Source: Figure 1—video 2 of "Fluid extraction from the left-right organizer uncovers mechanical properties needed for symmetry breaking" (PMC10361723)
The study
The authors use a micropipette to manipulate the fluid inside the left-right organizer of living zebrafish embryos (Kupffer's vesicle, KV, a small fluid-filled organ where motile cilia drive flow) at different somite stages, then follow the embryos to study how left-right asymmetry is set up.

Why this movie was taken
It documents the fluid extraction technique, here in an embryo at the 5-somite stage (a companion movie shows the 8-somite stage). Embryos in these extraction experiments are described as wild type. One grey-scale panel of processed bright-field images at ×10 magnification; no fluorescent marker is shown. A micropipette, seen entering from the top, is used to apply suction to the KV lumen. In the methods, a second pipette holds the embryo; it is not evident in the first and last frames. The frames have no labels, clock or scale bar; frame interval and duration are not given, and the exact outline of the KV is not marked. The stage is taken from the caption.

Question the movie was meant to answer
What happens at the pipette tip and in the surrounding tissue during the procedure?

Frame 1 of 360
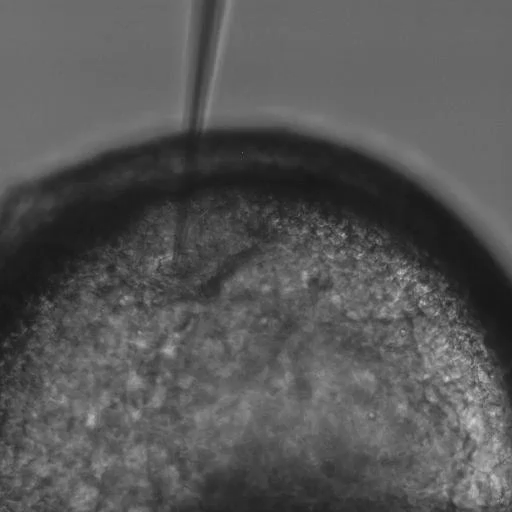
Kupffer's vesicle is a small epithelial sac in the zebrafish tailbud, next to the yolk. Other work shows that its lining cells secrete chloride through CFTR, water follows and inflates the lumen, and each cell extends a cilium, mostly motile, into that fluid. The cilia are tilted and more crowded dorsally and anteriorly, so they drive a circulating flow that is fastest at the anterior end, where it runs leftward (PMC4980428). This flow lowers *dand5* on the left (PMC8047213), which frees Nodal signalling to spread through the left lateral plate mesoderm. The lumen first opens at about 2 somites and is fully expanded by about 8 (PMC5800858), so at 5 somites it is still inflating. Withdrawing the fluid removes the medium that carries both mechanical force and any secreted signals, so the later organ positions can show whether flow at this stage matters.

Here the embryo has already been penetrated: the pipette shaft continues past the dark, refracting margin and its tip ends within the granular tissue beneath. A faint dark arc lies just beyond the tip and could be the far wall of a small lumen. Farther on is a dark oblique furrow; it could be a tissue boundary or a fold from the pipette's pressure, and one frame cannot decide. The surrounding tissue looks continuous, with no obvious tear or spilling cells. The lumen wall cannot be traced all round and cilia are not resolved, so whether the tip is inside the lumen, and whether suction has begun, remains open.

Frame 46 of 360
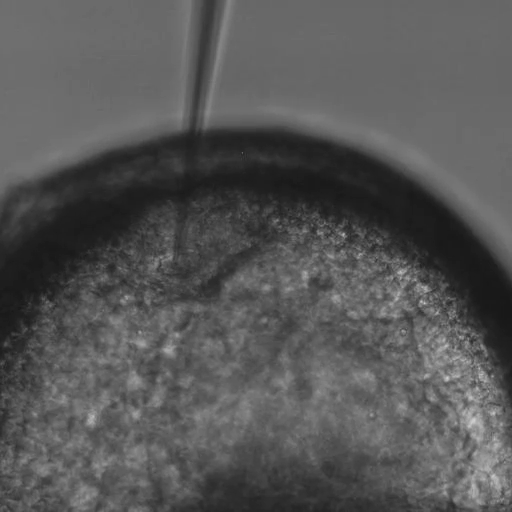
The tailbud holds its shape around the stationary pipette, with no clear sign that fluid is leaving the vesicle. The tip stays at the same depth, and the oblique furrow keeps nearly the same position and length. Slight changes in the fine texture beside the tip are too small to separate from small focus or image fluctuations. The tissue is neither visibly drawn toward the opening nor torn, and the embryo's margin keeps its curvature.

A fluid-filled epithelial sac should shrink as its volume is withdrawn, with its walls moving closer together, so either suction has not yet had an appreciable effect or the lumen's response is hidden in this thick, unlabelled tissue. The furrow's persistence argues against a brief ripple from pipette movement, but it still fits either a standing tissue boundary or a fold held by the pipette.

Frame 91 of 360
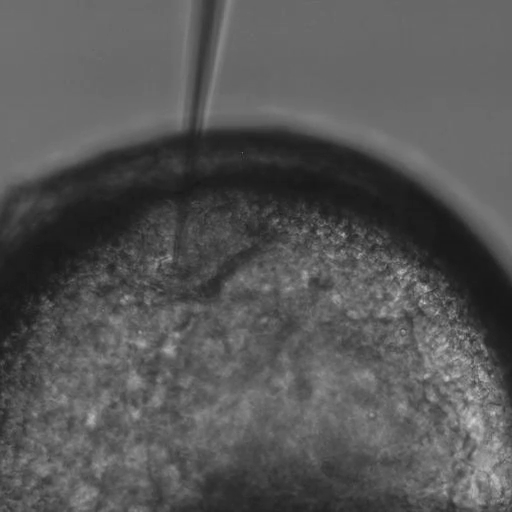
The tailbud and neighbouring yolk still hold their shape, and the vesicle shows no identifiable collapse. The tip stays at the same depth, neither the faint arc just beyond it nor the furrow farther out moves toward the opening, and the embryo's margin keeps its curvature.

The only difference is in the fine tissue texture beside and just beyond the tip, where a short refractile edge against the pipette is very slightly crisper, while yolk landmarks farther away are unchanged. This could reflect a slight shift of cells or fluid at the opening, but it is too faint to count as aspiration and may be image noise.

If the arc is the lumen's far wall, its stability says the vesicle is not yet losing appreciable volume in this plane. The furrow's stability does not show what the furrow is, because nothing near it has been made to move. Probably suction is still weak or not yet applied, or the tip is partly blocked by tissue. Slow withdrawal from a part of the lumen outside the focal plane would also look like this.

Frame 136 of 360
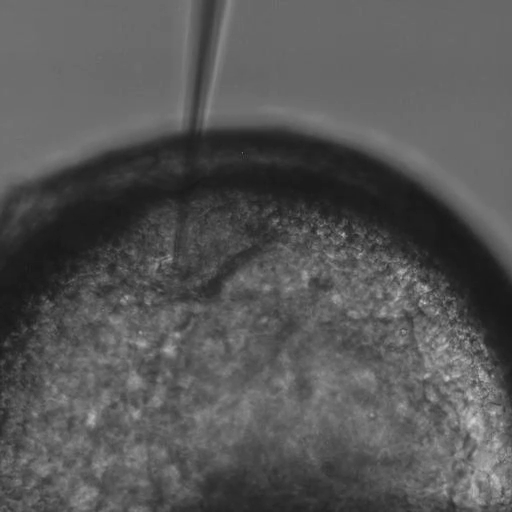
The tailbud still shows no resolvable response to the pipette. The tip keeps its depth, the furrow beyond it neither narrows nor bends toward the opening, and the granular yolk texture farther away stays in register.

The short refractile edge against the tip, which I noted as newly crisper, persists in the same place, so it is better read as a standing interface, perhaps cells or matrix pressed against the glass, than as material moving into the opening.

The stillness suggests the tissue is in mechanical balance around the pipette, with any pull too weak to deform it visibly. It does not show that the vesicle is still full: at 5 somites the lumen is typically small, and a modest loss of fluid could be taken up by inward movement of its walls out of focus. The frames therefore still cannot date the start of extraction.

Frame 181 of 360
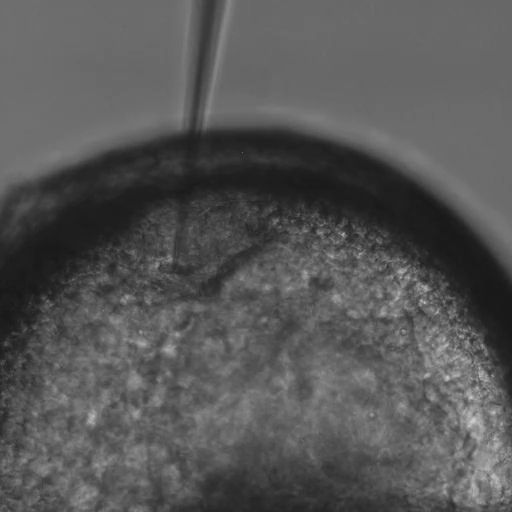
The tissue at the pipette opening now deforms for the first time, as expected if suction has started to draw fluid out of the vesicle. The stillness lasts until about frame 163; from then on the faint dark arc beyond the tip moves steadily toward the opening and darkens into a distinct band, having crossed roughly a fifth of the gap between it and the tissue on the pipette side. Between the band and the oblique furrow, tissue is dragged after it and rearranges into fine curved streaks.

As fluid leaves a closed sac faster than its epithelium can replace it, pressure falls and the compliant walls move inward; the band is therefore probably the far wall of the lumen being pulled in. The pipette shaft is steady, and an advancing pipette would push this tissue away rather than bring it closer, so suction is the better explanation. Cells drawn against the opening would look similar.

The inner end of the furrow also shifts a little toward the tip and narrows, while its outer part stays fixed. The yolk just beyond follows only very slightly and the yolk farther off stays in register, so the pull fades with distance. No tear or material travelling up the glass is visible, and without a fully traced lumen, emptying remains an inference.

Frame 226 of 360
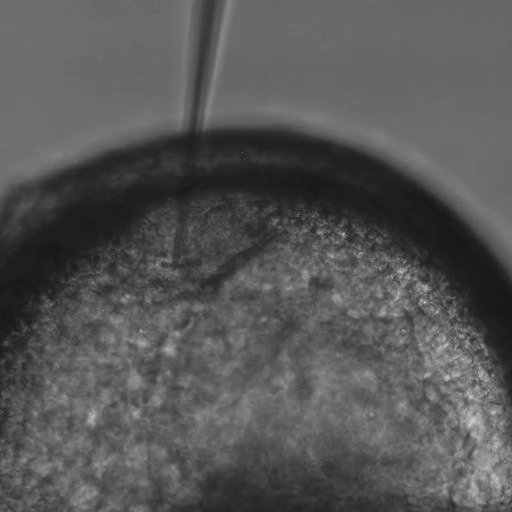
The two sides of the vesicle appear to close on each other at the pipette opening and then stop, as expected if a small lumen has lost most of its fluid in this plane. The dark band that began as the far arc continues toward the tip until about frame 203, while the tissue on the pipette side moves a shorter distance the opposite way. They meet as a short, straight bar across the tip, and landmarks on the two sides are now about two-fifths as far apart as before suction took hold. After that the bar barely changes.

The bar is probably the nearly emptied, slit-like lumen with its walls in contact. Movement from both sides toward one line is hard to get from a pipette sliding along its axis, and the shaft is steady, so pipette motion is an unlikely cause. Apposed walls could then block the opening and stop further deformation.

The curved streaks beyond the tip have faded, so that tissue has rearranged or left focus. The furrow's inner end moves further toward the tip and stays slimmer, as if it were mechanically linked to the vesicle, whereas its outer part does not move. The yolk immediately beyond shifts only very slightly and the yolk farther away still less. No tear or cells entering the pipette can be seen, and the emptied volume cannot be measured.

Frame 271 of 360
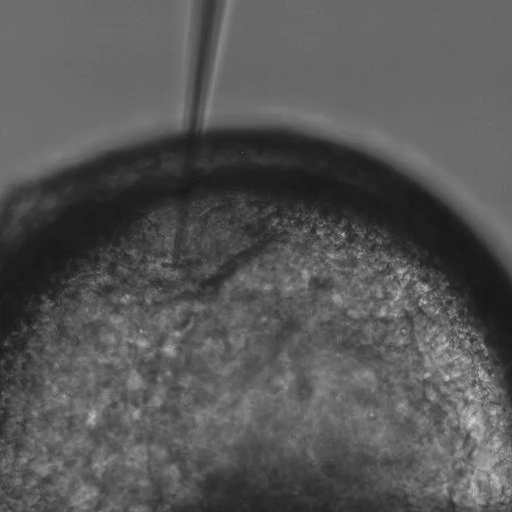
The tissue at the pipette opening holds its compact shape, so the vesicle is neither closing further nor refilling to a visible degree. The bar across the tip keeps its position and, on the side nearer the furrow, its darkness; the short stub on the other side looks slightly fainter, which is too small a change to read as movement of the walls.

A lumen whose walls have met would behave like this: with no fluid left between them in this plane, continued suction has little to move, and the walls may also plug the opening. Suction that has stopped, with the walls staying together because fluid has not been replaced, would look the same.

No clear space reopens at the tip. The furrow, including its shifted inner end, the yolk texture and the embryo margin hold their positions, so the surrounding tissue neither caves in nor springs back, and no tear or escaping cells are visible. Complete emptying remains unproven.

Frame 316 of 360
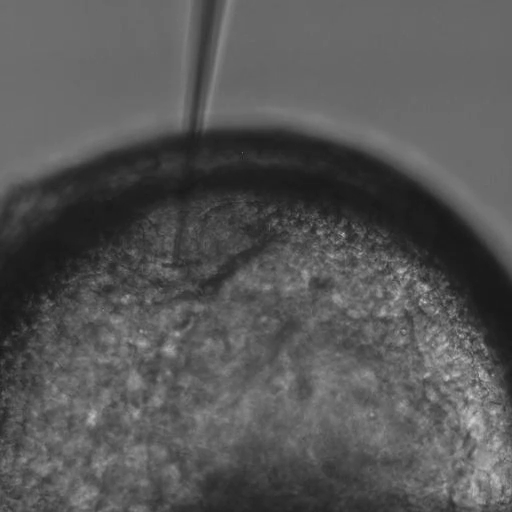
The vesicle rests in the compact state it reached earlier, neither visibly closing further nor refilling. The bar across the tip keeps the same depth and essentially the same darkness, reaching to both sides.

A persistent bar fits collapsed walls or a fold of lining held against the glass, with suction and tissue resistance probably balanced or the opening blocked. Refilling would depend on epithelial secretion, which in other work inflates the lumen between about 2 and 8 somites (PMC5800858), a matter of hours, so a lack of visible recovery here probably says little about whether those cells still work. The furrow, yolk texture and embryo margin keep their places, with no tear or escaping cells, so the visible disturbance remains local.

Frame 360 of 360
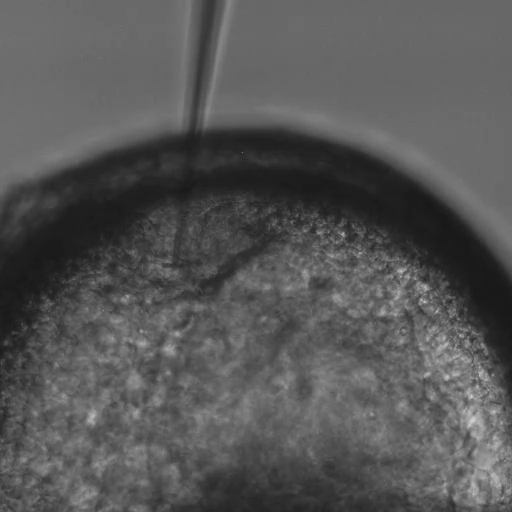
The tissue around the pipette ends the movie in the same compact state, neither closing further nor springing back. The bar still crosses the tip at the same depth with steady contrast. The furrow, yolk texture and embryo margin also hold their positions.

Over the whole movie, the tissue at the opening stayed still, deformed once between about frames 163 and 203, and then held. Because the two sides of the deforming region moved toward each other around a steady pipette, the sequence is best read as suction drawing a small, soft-walled lumen closed until its walls met or blocked the opening. The response faded within a short distance, with only the furrow's inner end clearly following, and no tear or cells drawn into the glass can be seen.

If the lumen did empty, its cilia would have little or no fluid left to drive, so directional flow should stop until the epithelium secretes more. Because the pipette is still inserted at the end, the movie cannot show healing, refilling or any effect on left-right asymmetry.

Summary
Kupffer's vesicle works as a pressurised epithelial sac. In other work, its lining cells secrete chloride through CFTR, water follows and inflates the lumen from about 2 to 8 somites (PMC5800858), and motile cilia drive the directional flow that lowers *dand5* on the left (PMC8047213). Withdrawing fluid should collapse the soft walls and leave the cilia little to move.

The pipette is already inside the tailbud at frame 1, with a faint dark arc, probably the far wall of a small lumen, just beyond its tip. The tissue holds its shape until about frame 163. The arc then moves toward the tip and darkens, the tissue on the pipette side moves a shorter distance the opposite way, and by about frame 203 they meet as a short bar across the tip. This state lasts unchanged to frame 360. Because the two sides converge while the pipette stays steady, suction drawing a small lumen closed is the best explanation; a pipette movement would not readily produce it. The yolk away from the tip and the embryo margin stay in place throughout. Frame interval is unknown, so no rates in real time can be given.

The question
The movie answers the question in large part. The tissue at the tip stays still at first (frames 1 to about 163), closes in on the opening from both sides, mostly from the far side (about 163–203), then holds a compact shape (203–360). Landmarks on the two sides end about two-fifths as far apart as they began. The surrounding tissue keeps its overall form, with no visible tear, escaping cells or material travelling up the glass; the inner end of the neighbouring furrow is drawn a short way toward the tip, and the yolk just beyond it follows only very slightly.

This fits fluid extraction with little visible collateral damage, and resembles the companion 8-somite movie, where a clearly outlined lumen shrinks and crumples. However, the lumen outline is never fully traced, no meniscus moves in the pipette to report volume, and cilia are unresolved, so the extent of emptying and any hidden cell injury remain unproven. The pipette never leaves, so recovery is not shown.

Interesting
1. The deformation fades within a short distance of the tip. The vesicle's wall or surrounding matrix may absorb the pull before it reaches the yolk. I am sure of the visible locality, but unsure of the cause. Tracking labelled membranes in three dimensions during suction, alongside a pipette placed without suction, would test it.

2. The compact state persists without visible refilling. Walls may seal the opening, suction may continue, or secretion may be too slow to show. The persistence is clear, its cause is not. Releasing suction and measuring a dye-filled lumen, with and without CFTR inhibition, would separate these.

3. The oblique furrow's inner end moves toward the tip and narrows at the same time as the collapse (about frames 163–203) and stays there, while its outer part does not move. The furrow is probably a tissue boundary whose inner end is mechanically linked to the vesicle. I am fairly confident of the movement, because it starts and stops with the collapse and the rest of the image stays in focus, but not of the structure's identity. Confocal imaging with membrane and yolk-boundary markers would identify it and show whether it moves as lumen volume falls.

